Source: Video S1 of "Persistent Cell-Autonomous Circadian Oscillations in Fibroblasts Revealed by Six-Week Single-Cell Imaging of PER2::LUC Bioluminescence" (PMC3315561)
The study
The authors image bioluminescence from single primary fibroblasts, dissociated from tails of neonatal PER2::LUC knock-in mice and kept in culture for about 6 months, to measure the stability and precision of the circadian clock in individual cells.

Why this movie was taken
It is an example recording, showing one of the two cultures analysed (it contains cells #1–30 of 80). The cells are in sealed dishes in serum-free medium with luciferin at constant 36°C, in the dark; cells do not divide in this medium. Grey level is light from the PER2 protein fused to firefly luciferase: brighter means more PER2::LUC signal. Single panel, 4× objective, 8×8 pixel binning, background subtracted, cosmic ray artifacts removed. Exposures of 29.8 min were taken every 30 min; the movie covers 43.9 days. With 527 frames in the file this suggests about 2 h per frame, but many frames repeat, so the exact step is unsure. Field 3.3 mm across; no clock or scale bar is described. The green line at the right edge is not explained.

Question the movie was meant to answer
How does the PER2::LUC signal of individual fibroblasts behave over weeks in constant conditions, and how do cells compare with one another?

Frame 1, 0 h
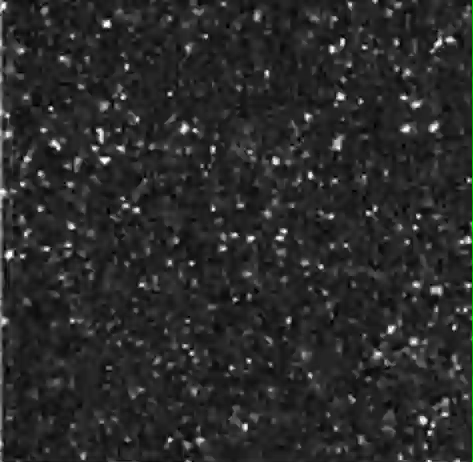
Each fibroblast carries its own circadian clock, and its light reports how much PER2 it holds. From other work, CLOCK and BMAL1 switch on the Per and Cry genes; PER and CRY proteins accumulate, enter the nucleus and repress that transcription, then are phosphorylated and degraded, so repression lifts and a cycle of about a day restarts. Because luciferase is fused to PER2, emission should rise and fall with the protein, provided luciferin, ATP and oxygen hold up. In the animal, the brain's suprachiasmatic nucleus keeps such peripheral clocks aligned. Here dissociated cells sit in constant warmth and darkness without serum, so the experiment asks how steadily each clock runs alone for weeks, and whether neighbours stay in step.

At the start, many cells are alive enough to make and fuel the reporter: hundreds of separate sources glow across the dish. Most are compact spots, while a few are elongated, consistent with spread fibroblasts. Brightness differs greatly, even between close neighbours, with intense cells beside barely detectable ones. That could mean different clock phases, but also different PER2 levels, cell sizes or health. One exposure, averaging half an hour, cannot separate these; only each cell's later rise and fall can.

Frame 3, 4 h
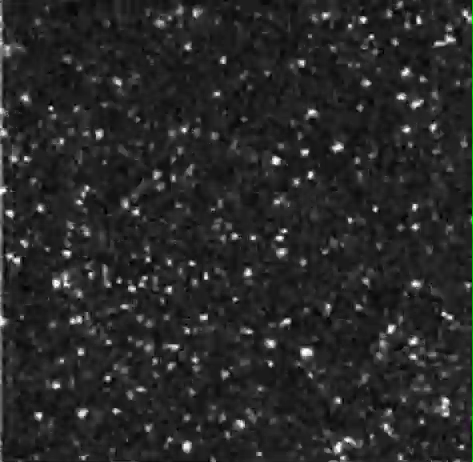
Many fibroblasts pass through a PER2 peak together near 2 h, although their clocks are not all at the same phase. Clearly bright cells increase from 0 to 2 h, as about six in ten sources gain light, so PER2::LUC is probably accumulating faster than it is degraded. By 4 h more than half of the sources are dimming, probably as transcription is repressed and existing PER2 is cleared. A minority run the other way in each step, and some, including a close pair beside a faint elongated cell, stay bright throughout. A change in luciferin, oxygen or temperature could add to the shared part but cannot explain gains and losses side by side.

In the left part of the dish, about half of the upper cells are dimmer at 4 h than at the start, while about two thirds of the lower cells are brighter, several having lit up from near darkness by 2 h. That might be local phase similarity set by handling, or chance; it does not show coupling. Cell movement could explain some appearances, and four hours cannot yet establish a circadian cycle.

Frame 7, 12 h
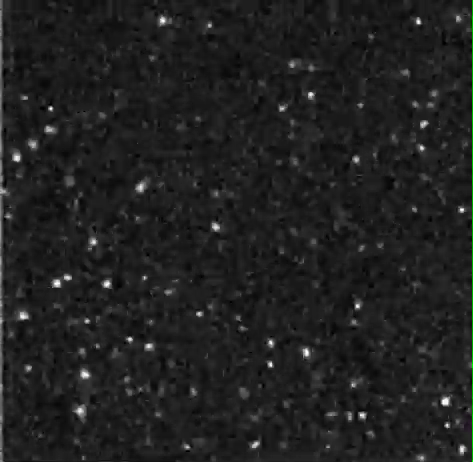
Most fibroblasts are now losing PER2::LUC together, so clearance is outpacing synthesis: probably PER and CRY have shut down their own transcription and the existing PER2 is being degraded. Of the hundreds of cells glowing at 4 h, only several dozen are still clearly bright at 12 h. The upper dish dims first, while many cells in the lower half hold until about 8 h and then fade, in line with the earlier faders above and risers below.

This shared fall follows the shared peak near 2 h, so many clocks began at similar phases. Handling or a medium change may have set them without any coupling between cells: fibroblasts elsewhere respond to a medium change, which can synchronize cells in culture (PMC3911982). A minority disagree: an elongated cell in the left half brightens by 10 h, two sources appear near the left edge at 12 h, and a close pair below stays lit throughout. Falling luciferin or a settling culture could add to the decline but cannot explain those gains. Recovery of the dim cells would point to cycling rather than death.

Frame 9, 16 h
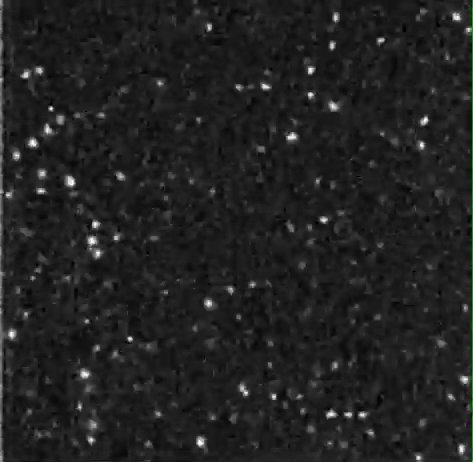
The dish-wide fall has given way to turnover: some fibroblasts are clearing PER2::LUC while others accumulate it, so the lit set changes while several dozen cells stay bright. In the left half, a faint cell brightens strongly by 14 h, and one cell that stays bright gains glowing neighbours above and below it by 16 h. More cells switch on near the top and upper right. Repression has probably lifted in these cells, letting CLOCK and BMAL1 drive Per2 again.

Meanwhile the close pair that had held out fades through 14 h and is lost by 16 h, as does the elongated cell that rose by 10 h. The pair was probably at a later phase rather than steady.

Many risers lie in the upper dish, which dimmed first, so they could be starting a new cycle. Their gains argue against uniform luciferin loss or widespread death, but whether they are the same cells that faded earlier, and their periods, remains unproven.

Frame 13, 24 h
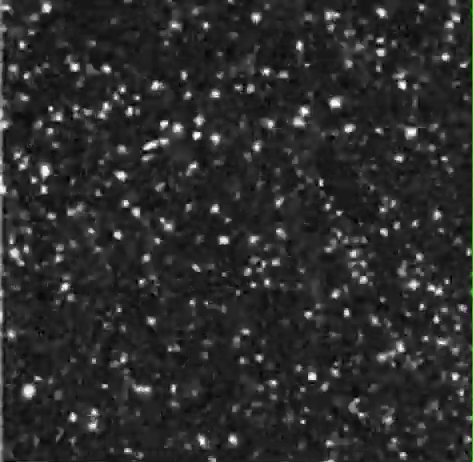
Most fibroblasts are accumulating PER2::LUC again, as expected if repression has lifted and CLOCK and BMAL1 are driving Per2 into a second cycle. From several dozen bright cells at 16 h, the dish returns to hundreds by 24 h, at least as many as at the start. This argues strongly that the trough was clock repression rather than death or spent luciferin, although one trough and one recovery cannot give a period.

Cells in the upper dish, which dimmed first, recover fastest at 18 to 20 h. The right side follows by 22 h, while much of the lower left and centre stays sparser at 24 h. The order of fall is thus roughly kept in the rise, consistent with inherited phase differences, though not evidence of coupling.

A minority run against the crowd: a vertical trio on the left peaks near 16 h and fades one after another by 24 h, two of three neighbours in a row in the lower right dim while the third stays bright, and a bright cell near the centre is past its peak and falling by 22 to 24 h. Their clocks probably peaked during the others' trough.

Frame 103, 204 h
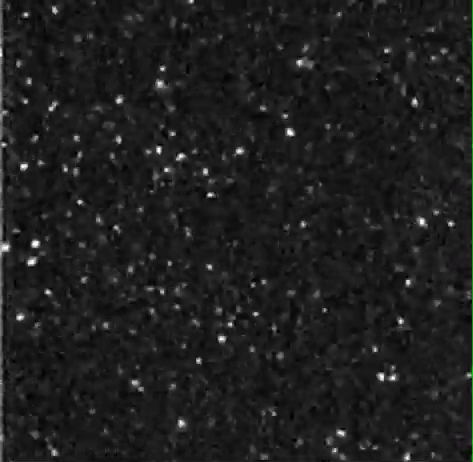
The fibroblasts are still cycling after more than a week, but their shared rhythm has decayed until each largely follows its own schedule. At 26 to 30 h most cells peaked together, with about six times as many bright cells as in the trough near 42 h. The dish rose again near 56, 82 and 106 h, each time less and above a shallower trough, which is how a population looks as its clocks drift apart. A weak collective rhythm survives: bright cells fall by nearly half from 178 to 188 h and then recover.

Single cells meanwhile keep strong swings. In the left half, a bright cell and its lower neighbour are strong at 180 to 184 h, fade by 188 h, are nearly lost at 192 to 196 h, and return in the same places by 204 h, so PER2 cleared and rebuilt in about a day. A cell beside them at the edge peaks at 196 to 202 h, and a cluster farther in shines at 190 to 198 h, while the pair is mostly low.

Without a shared cue, small period differences and random drift have probably spread the phases, which argues against strong coupling. Fewer peaks are very bright than at 24 to 30 h, so phase spread is not the whole story: falling luciferin, lower PER2 or cell loss may contribute.

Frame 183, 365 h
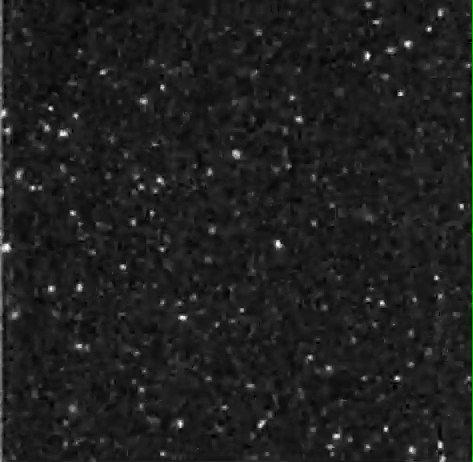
The fibroblasts still cycle after more than two weeks without a shared daily rhythm, so their clocks are self-sustaining under these constant conditions. In the upper left, a bright cell and its dimmer neighbour shine at 341 h, are nearly lost by 349 to 353 h, and return in the same places by 361 to 365 h. A cell below them does the reverse, bright at 353 to 357 h and dark by 361 h. Farther down, another pair glows at 345 to 349 h, vanishes, and reappears at 365 h. Each site probably shows PER2 being cleared and rebuilt in roughly a day.

No trough now sweeps the dish: some cells always rise as others fall. The phases have therefore probably spread further since 204 h, arguing against strong coupling.

Of the pair followed at 204 h, only a dimmer source remains clear at the upper site, around 349 to 357 h. The lower cell may have weakened, moved or died. Many other peaks still look comparable with 204 h, so luciferin is probably not close to exhaustion.

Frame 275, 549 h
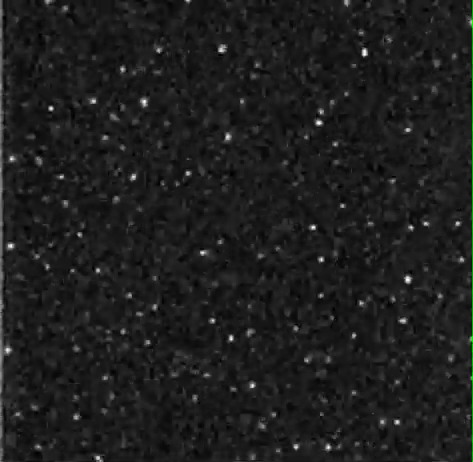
The fibroblasts still cycle after almost 23 days, each on its own schedule. In the left half, a cell at the dish edge is bright from 525 to 533 h, lost from 537 to 545 h, and back at the same site by 549 h. A cell above and farther in fades by 531 h and returns at 545 to 549 h. Both sites were also bright at 365 h, so the same cells have probably cleared and rebuilt PER2 about daily throughout. The edge cell's bright neighbour, about 0.2 mm farther in, peaks only some 4 h after it, near 532 h, while a fainter cell just beyond that neighbour peaks at 541 to 545 h, during the edge cell's trough.

No collective trough has returned, so neighbours have not visibly resynchronised. Many peaks remain comparable with 365 h, suggesting that luciferin and cell health still support the reporter.

One small source in the upper left stays equally bright at every time, including 365 h. It could be an arrhythmic cell, but its unchanging position and intensity make a detector defect more likely.

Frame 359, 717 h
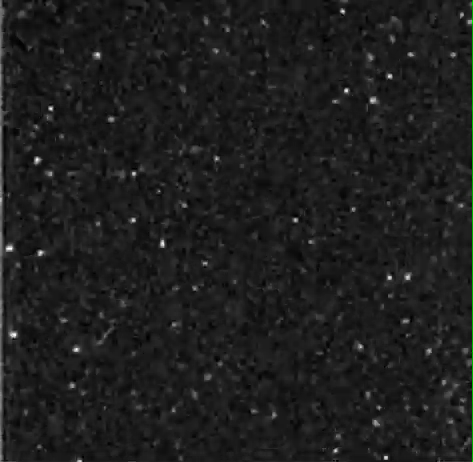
The fibroblasts still clear and rebuild PER2::LUC about once a day at almost 30 days, each on its own schedule. The edge cell in the left half shines from 693 to 701 h, is lost from 705 to 713 h and returns by 717 h, while its bright neighbour peaks at 709 to 713 h, during the trough. Seven cycles earlier the same two cells peaked within about 4 h of each other. The edge cell has since averaged 24.0 h per cycle and the neighbour about 25.5 h, so the pair has slid from nearly together to nearly opposed. Two cells only 0.2 mm apart that keep different periods and pass through each other's phases are not strongly coupled. Higher up, another cell fades by 699 h and returns at 713 to 717 h, as cells farther in rise around 701 to 705 h and fade by 717 h.

Fewer cells are bright than at 549 h. The daily average of clearly bright cells is down by about a fifth and changes little within the day, so loss or weakening of cells explains this better than phase clustering. Strong individual peaks argue against luciferin exhaustion. The small constant source remains unchanged, strengthening the detector-defect reading.

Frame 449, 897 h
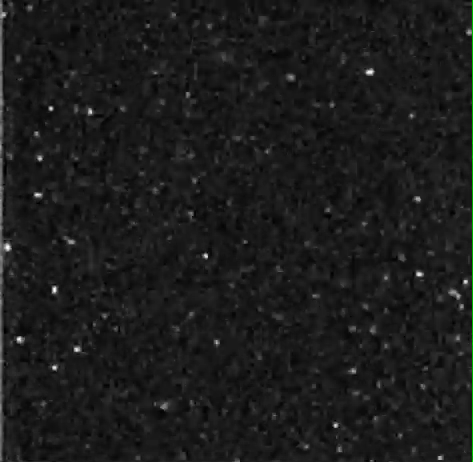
The fibroblasts still clear and rebuild PER2::LUC about daily after more than 37 days, so their clocks outlast weeks without a shared cue. In the left half, the edge cell shines at 873 to 877 h, is lost from 881 to 889 h and returns by 891 h, while its neighbour peaks from 881 to 889 h. This opposed order was also seen at 717 h, but the cells do not hold fixed periods: over the last seven cycles the edge cell has averaged about 25.1 h, longer than its earlier 24.0 h, and the neighbour about 24.6 h, shorter than before. Their clocks may have wandered to similar periods by chance; two cells cannot show whether they influence each other. Several cells nearby, and one in the upper right, are bright at 873 h, vanish, and are back at the same sites by 897 h. Meanwhile upper-dish cells peak around 877 to 881 h and fade, so phases differ although some neighbours coincide.

One lower-left cell becomes the brightest of all from 885 to 895 h, then dims sharply by 897 h. Luciferin therefore still supports strong peaks, but fewer cells are clearly bright than at 717 h, so some have probably weakened or died.

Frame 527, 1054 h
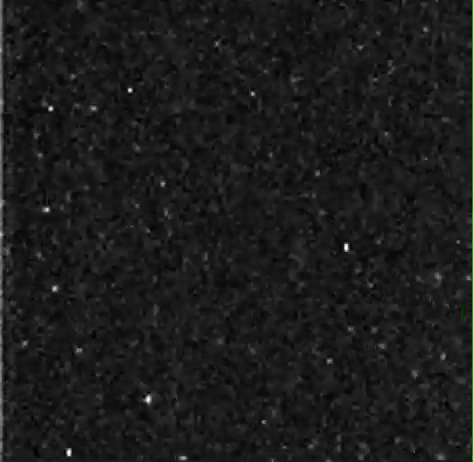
The remaining active fibroblasts still cycle at almost 44 days, so individual clocks have persisted to the end of the recording without a shared cue. In the lower left, two cells lit at 897 h fade out between 1030 and 1034 h and glow again by 1048 to 1050 h at nearly the same sites. This is consistent with PER2 being cleared and rebuilt within about a day. Phases still differ: a cell toward the centre shines from 1036 to 1042 h and is lost by 1046 h, while one farther down rises from darkness by 1042 h and peaks at 1046 to 1050 h.

That strong peak shows that luciferin still supports bright emission, yet clearly bright cells are now few and the edge cell returns only weakly. Cell loss or falling PER2 in individual cells is therefore a likelier main cause than exhausted luciferin. Two intense sources seen only at 1054 h could be residual cosmic-ray hits. The constant upper-left source remains unchanged, as expected of a detector defect.

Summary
Each fibroblast runs its own clock: CLOCK and BMAL1 drive *Per* and *Cry*, whose proteins repress that transcription until they are degraded. This loop is known from other work; the movie reports only its PER2 output. Hundreds of cells glowed together near 2 h, most had dimmed by 12 h, and most peaked again at 26 to 30 h, so many clocks began at similar phases, probably set by handling or a medium change. The shared rhythm then damped over several smaller dish-wide peaks near 56, 82 and 106 h. By 204 h it was weak, and after about 250 h the phases were indistinguishable from random, as expected of weakly coupled or uncoupled clocks drifting apart. Individual cells kept cycling to the end. One source near the left edge of the dish gives about 42 pulses from roughly 54 h, with only a weaker last one. Bright cells became steadily fewer, from about 150 at a time on the first day to about 20 on the last. Some sources drift, start or stop, so fibroblasts probably migrate, and some losses from view need not be deaths.

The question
Single fibroblasts raise and clear PER2::LUC about daily for weeks without a shared cue, and neighbours do not stay in step. The movie answers this clearly for persistence and only partly for precision. The edge cell's peaks average about 24 h apart, and seven cycles separate about 549 h from 717 h. Cells differ: across the dish most fitted periods lie within about a day plus or minus 1.5 h. Neighbours slide through each other's phases. From about 142 to 398 h a second edge cell, about 0.1 mm away, averaged 25.6 h while the first averaged about 23.3 h, so they went from opposed to together to opposed again without locking. True cycle-to-cycle variability needs finer traces from many tracked cells, because the file gives one value about every 2 h and its brightest cells saturate.

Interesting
1. Synchrony is lost within about ten days, while single-cell swings remain strong. The early fading of the dish-wide rhythm is therefore mainly dephasing, not damping of each clock, although cells also weaken or disappear later. Confidence is fairly high. A medium change late in the recording should realign the surviving cells if this is right.

2. The edge cell's period lengthens, from about 23.6 h between 154 and 720 h to about 25.1 h afterwards. The dish seems to share this: the median fitted period is about 24.4 h from 180 to 420 h, 25.0 h from 540 to 900 h and 25.7 h in the last days. Aging medium or cells could slow all clocks; survival of slower cells, or uneven frame timing, could also produce it. Confidence is moderate, and one long-lived neighbour shortened its period instead. Renewing the medium in half the dishes would separate the medium from the cells.

3. Cells in the upper dish tended to peak first, by about 2 h across the field, at the first peak; the second peak shows a similar but uncertain trend. The gradient is weak beside the spread among neighbours. A gradient in temperature or medium during handling could have set it, or local signals could have; its cause is a guess. Repeating with rotated dishes, controlled medium changes and sparse plating would distinguish these.

